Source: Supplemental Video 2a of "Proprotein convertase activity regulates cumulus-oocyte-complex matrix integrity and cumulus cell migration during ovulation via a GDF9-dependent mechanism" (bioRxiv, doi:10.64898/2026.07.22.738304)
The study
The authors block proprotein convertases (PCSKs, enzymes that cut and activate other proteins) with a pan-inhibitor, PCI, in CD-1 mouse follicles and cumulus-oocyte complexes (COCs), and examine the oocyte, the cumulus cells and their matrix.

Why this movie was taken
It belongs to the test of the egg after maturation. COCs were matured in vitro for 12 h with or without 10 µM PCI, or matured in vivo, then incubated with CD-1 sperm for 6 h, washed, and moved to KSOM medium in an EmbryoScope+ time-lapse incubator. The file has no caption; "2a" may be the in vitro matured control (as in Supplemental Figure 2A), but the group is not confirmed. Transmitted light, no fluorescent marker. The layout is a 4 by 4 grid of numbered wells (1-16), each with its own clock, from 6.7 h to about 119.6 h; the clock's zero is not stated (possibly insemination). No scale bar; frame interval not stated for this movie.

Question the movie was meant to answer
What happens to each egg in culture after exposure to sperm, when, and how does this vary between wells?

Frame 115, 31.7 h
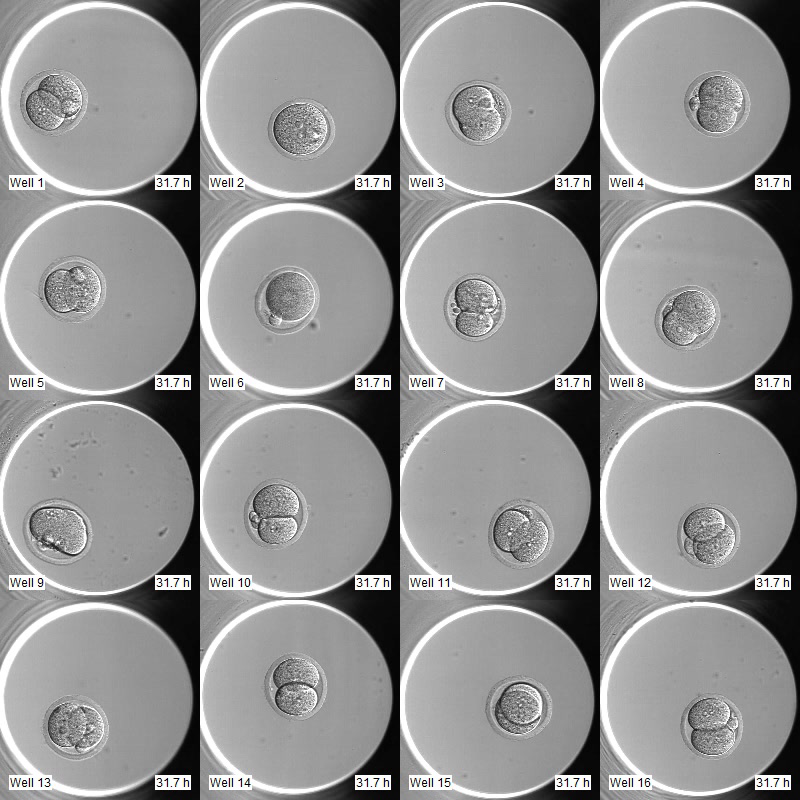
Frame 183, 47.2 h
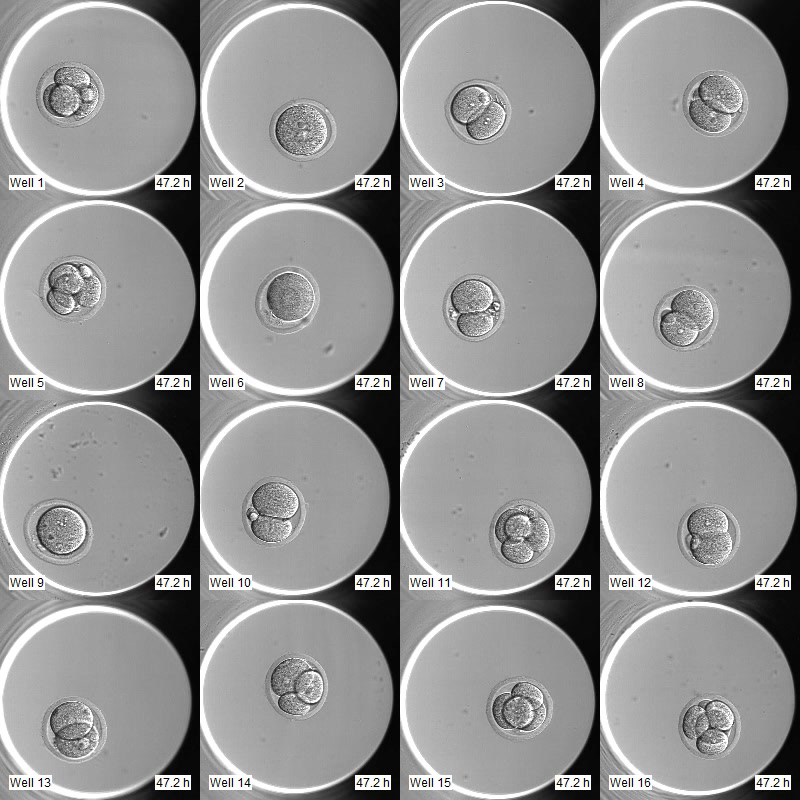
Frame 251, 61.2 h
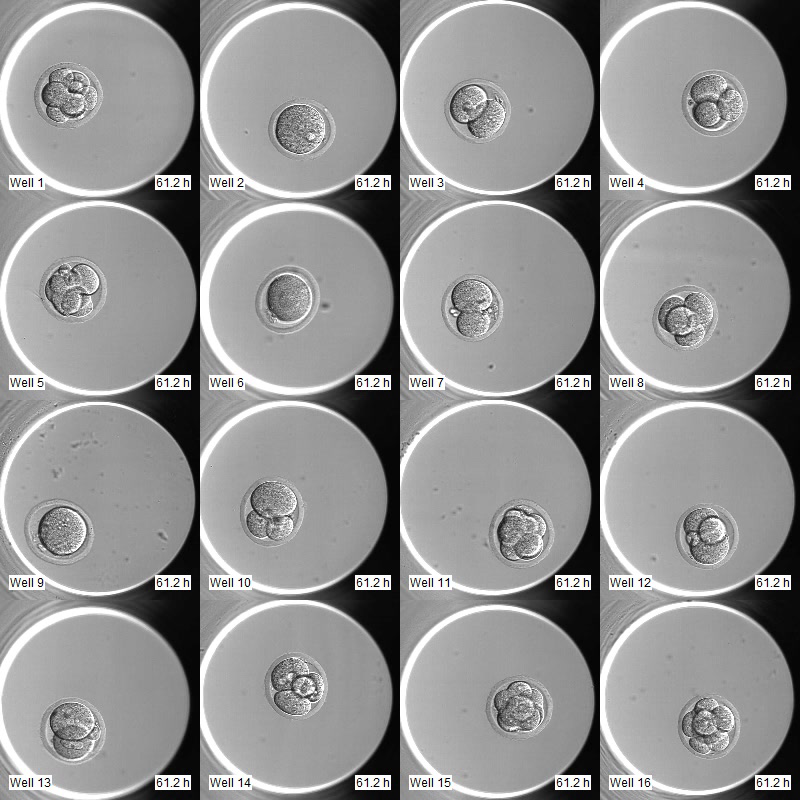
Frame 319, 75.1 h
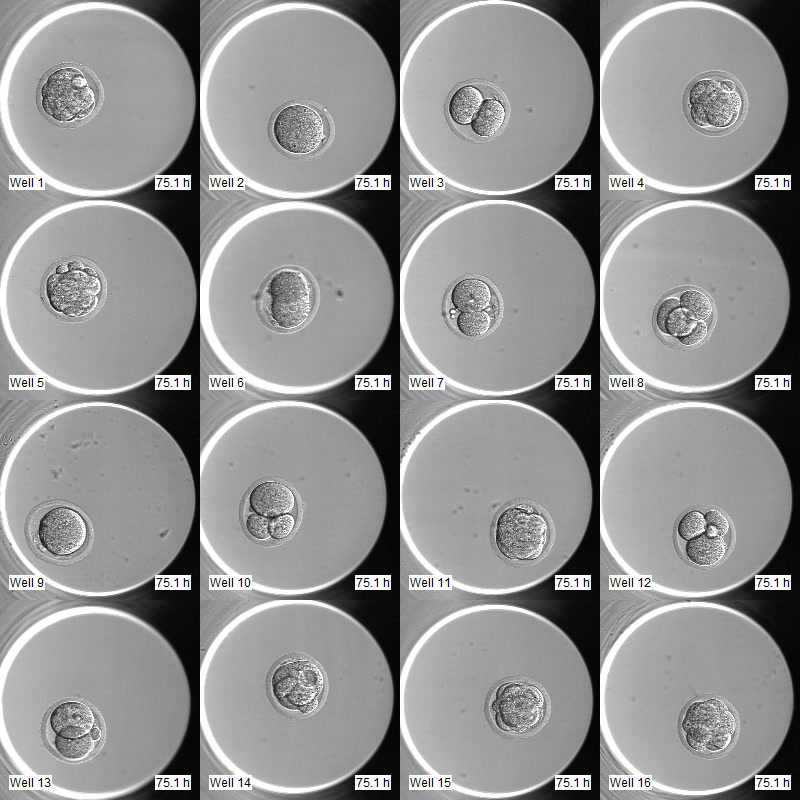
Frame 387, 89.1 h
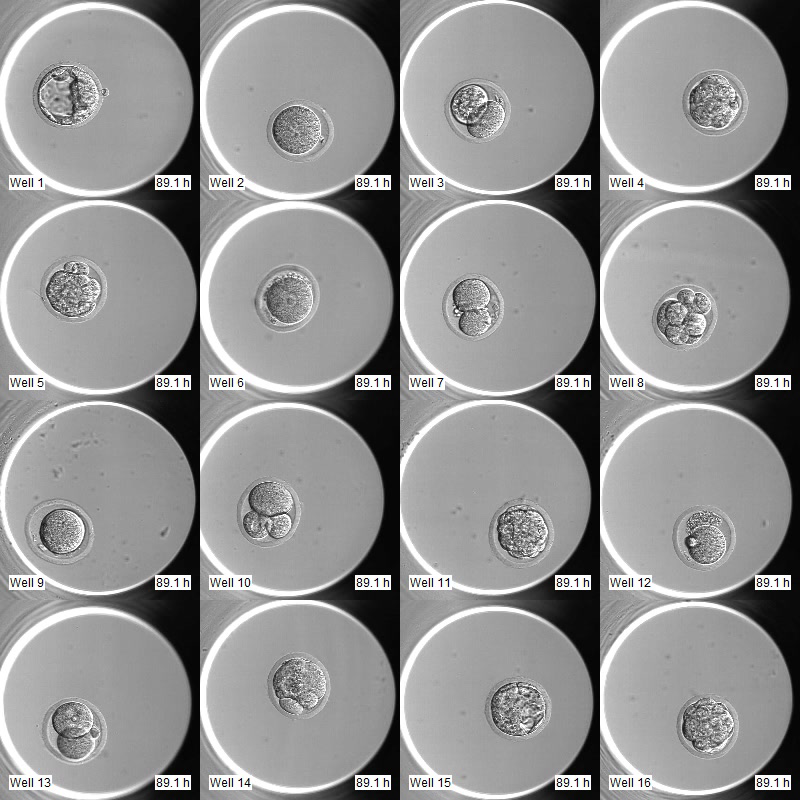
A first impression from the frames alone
The three slowest first cleavages are exactly the three permanent two-cell arrests. Seen: first cleavage at about 22.6 h (well 3), 24 h (well 13) and 25 h (well 7) are the last three of 13, and only these never divide again. The first four to cleave (11, 16, 1, 15) all become blastocysts; the middle group is mixed (5 and 4 succeed; 12, 14, 8 and 10 fail). If timing and arrest were unrelated, this exact match would have a 1 in 286 chance, although the pattern was noticed afterwards. This qualifies the summary's view that first-cleavage timing says little: it may be uninformative in the middle but decisive at the slow end. Inference: the defect behind the two-cell block may already exist in the zygote (DNA replication, spindle assembly or maternal stores) rather than arise at genome activation.

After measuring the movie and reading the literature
Slowest first divisions mark embryos stuck at two cells
In two movies of mouse embryos from IVF, all 5 embryos that first divided at 22 hours or later on the clock stayed at two cells, whereas all 39 that divided earlier (over three movies) divided again; why is not tested.

Whether a two-cell arrest was already in the making before the first division cannot be settled from these movies: there is no DNA, spindle or RNA marker and no second observer. The timing itself can be checked.

It holds. Thirteen of sixteen eggs in this movie cleave. The last three, wells 3, 13 and 7 at 22.0, 23.3 and 24.1 h on the clock, are the only three that never divide again. The margin is thin: well 4 divides at 21.4 h and makes a blastocyst. The pattern was noticed afterwards, so other movies matter. In the PCI movie the two latest of fifteen cleavers, at 26.7 and 47.3 h, are again the only permanent two-cell embryos, while thirteen of thirteen that cleave by 20.9 h divide again. In the in vivo movie all sixteen cleave by about 19.5 h and progress, so the late class is absent rather than tested. Pooled: 5 of 5 late cleavers arrest, 0 of 39 earlier ones do.

The rule has limits. Among embryos that divide again, cleavage time does not predict a blastocyst (p=0.33). The block can affect one blastomere only (well 10, apparently well 12), and well 12 was not late. Well 9, listed as uncleaved, furrows at f105-113 and re-rounds.

On origin, I scored when nucleoli vanish, marking pronuclear breakdown, on shuffled images. Four scorable arresters lose them at frames 56-165, eighteen dividers at 40-52. The following mitosis is longer on average in arresters but overlaps, and well 4 survives about 4.2 h of it. Delay is therefore visible before the two-cell stage, and lies in entering mitosis at least as much as in completing it. But the gap is about four frames, one in vivo embryo that develops comes nearly as late, and three arresters were recognisable to the scorer. Seeing delay in the zygote does not show that the same defect stops the two-cell embryo. Abnormal fertilisation, late sperm entry for two wells, damaged DNA and poor maternal stores all remain open.

The paper plots only daily stage percentages (Supplemental Figure 2); the passages read give no per-embryo timing. The principle is known: in ICR mice, late first cleavers arrest at two cells in 21.8% against 1.7% (PMC4518491), and sperm DNA damage produces late cleavage followed by two-cell arrest (PMC3576397). What is left as new is a sharper per-embryo association and a pre-cleavage landmark, in few embryos. Blind rescoring of the authors' 42-48 eggs per group would test both.

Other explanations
1. Chance or post hoc cutoff: 1/286 here, but 1/105 again in the PCI movie; about 0.05. Removing both PCI arresters leaves 3/3 versus 0/39.
2. Late sperm entry: well 3 shows a nucleolus by about f2-5 like its neighbours, against; wells 7 and 13 become clear only by f14-19, partly hidden by granules or dark cytoplasm, so open for them; PCI 13 has one by f20 and then waits to f165, against. About 0.15.
3. Abnormal fertilisation or activation (one pronucleus, polyspermy): PCI 13 shows mainly one large nucleolus, PCI 6 none clearly. One focal plane cannot count pronuclei. About 0.3 for at least some.
4. Long first mitosis causes the block: longer in arresters, but main well 4 takes about 4.2 h and becomes a blastocyst, and main 8, PCI 1 and PCI 14 take 3.3-3.6 h and divide. As sole cause about 0.15.
5. Fragmenting unfertilised eggs: 4 of 5 arresters have visible nucleoli; PCI 6 cannot be excluded.
6. Classical culture two-cell block: 16/16 in vivo matured eggs pass it, but a block acting only on weak eggs is not excluded; about 0.2.
7. Movie too short: excluded (about 95 h as two cells in main wells, 73 h in PCI 13).

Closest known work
PMC4518491 (opened), nearest: ICR mice fertilised in vivo; late cleavers arrest at two cells in 21.8% versus 1.7% of early cleavers, blastocyst about 61% versus 97%. Same: late first cleavage goes with two-cell arrest. Differs: one early/late cut without time-lapse; most late cleavers progress. Left as new: a per-embryo cutoff with 5/5 versus 0/39, and a pre-cleavage landmark (pronuclear loss), in a set mainly from in vitro matured eggs.
PMC4294880 (opened): in vitro matured mouse eggs give delayed embryos with persisting two-cell stages (29% on day 4) and asymmetric first cleavage; daily scoring, no per-embryo timing link.
PMC3576397 (opened): severe sperm DNA damage delays replication and reaching two cells, and most embryos that divide arrest at two cells; same sequence, but induced.
PMC8998204 (opened): zygotic DNA damage delays first cleavage and lowers progress.
PMC5632912 (opened): oxidative stress delays the first prometaphase/metaphase; two-, four- and eight-cell rates unaffected.
PMC8713988 (opened): mouse zygote morphokinetics; passages read do not address arrest.
PMC5575289 (search opening only): the first mouse M-phase is normally extended.

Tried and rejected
Against the reading or null: first versus second cleavage time in ten dividers, rho 0.60, p 0.07, and versus two-cell length rho 0.48, p 0.16: no graded slowing established. Timing as predictor of blastocyst among dividers: p 0.33. Messy first cleavage as specific predictor: rejected, seen in developing in vivo embryos. Long mitosis as sufficient cause: rejected by main well 4. Half-embryo block tied to lateness: not supported, well 12 cleaves early (f57) and still has an undivided blastomere. In vivo well 5 loses nucleoli about f52-54 and develops, close to the arrester range.
Other: frame-difference traces show first-cleavage bursts but well 1 drifts, so furrows were read by eye. PCI well 10 left out: pronuclei, then blebs and late constriction without convincing cleavage. Pronuclear loss not scored in main 1, 11, 14, 16 and PCI 6, 7; in vivo viewed but not formally scored. Draft claim of 69% cleaved at 24 h withdrawn. The draft's 'partly supported' is changed to 'cannot tell', because no test of cause was possible.

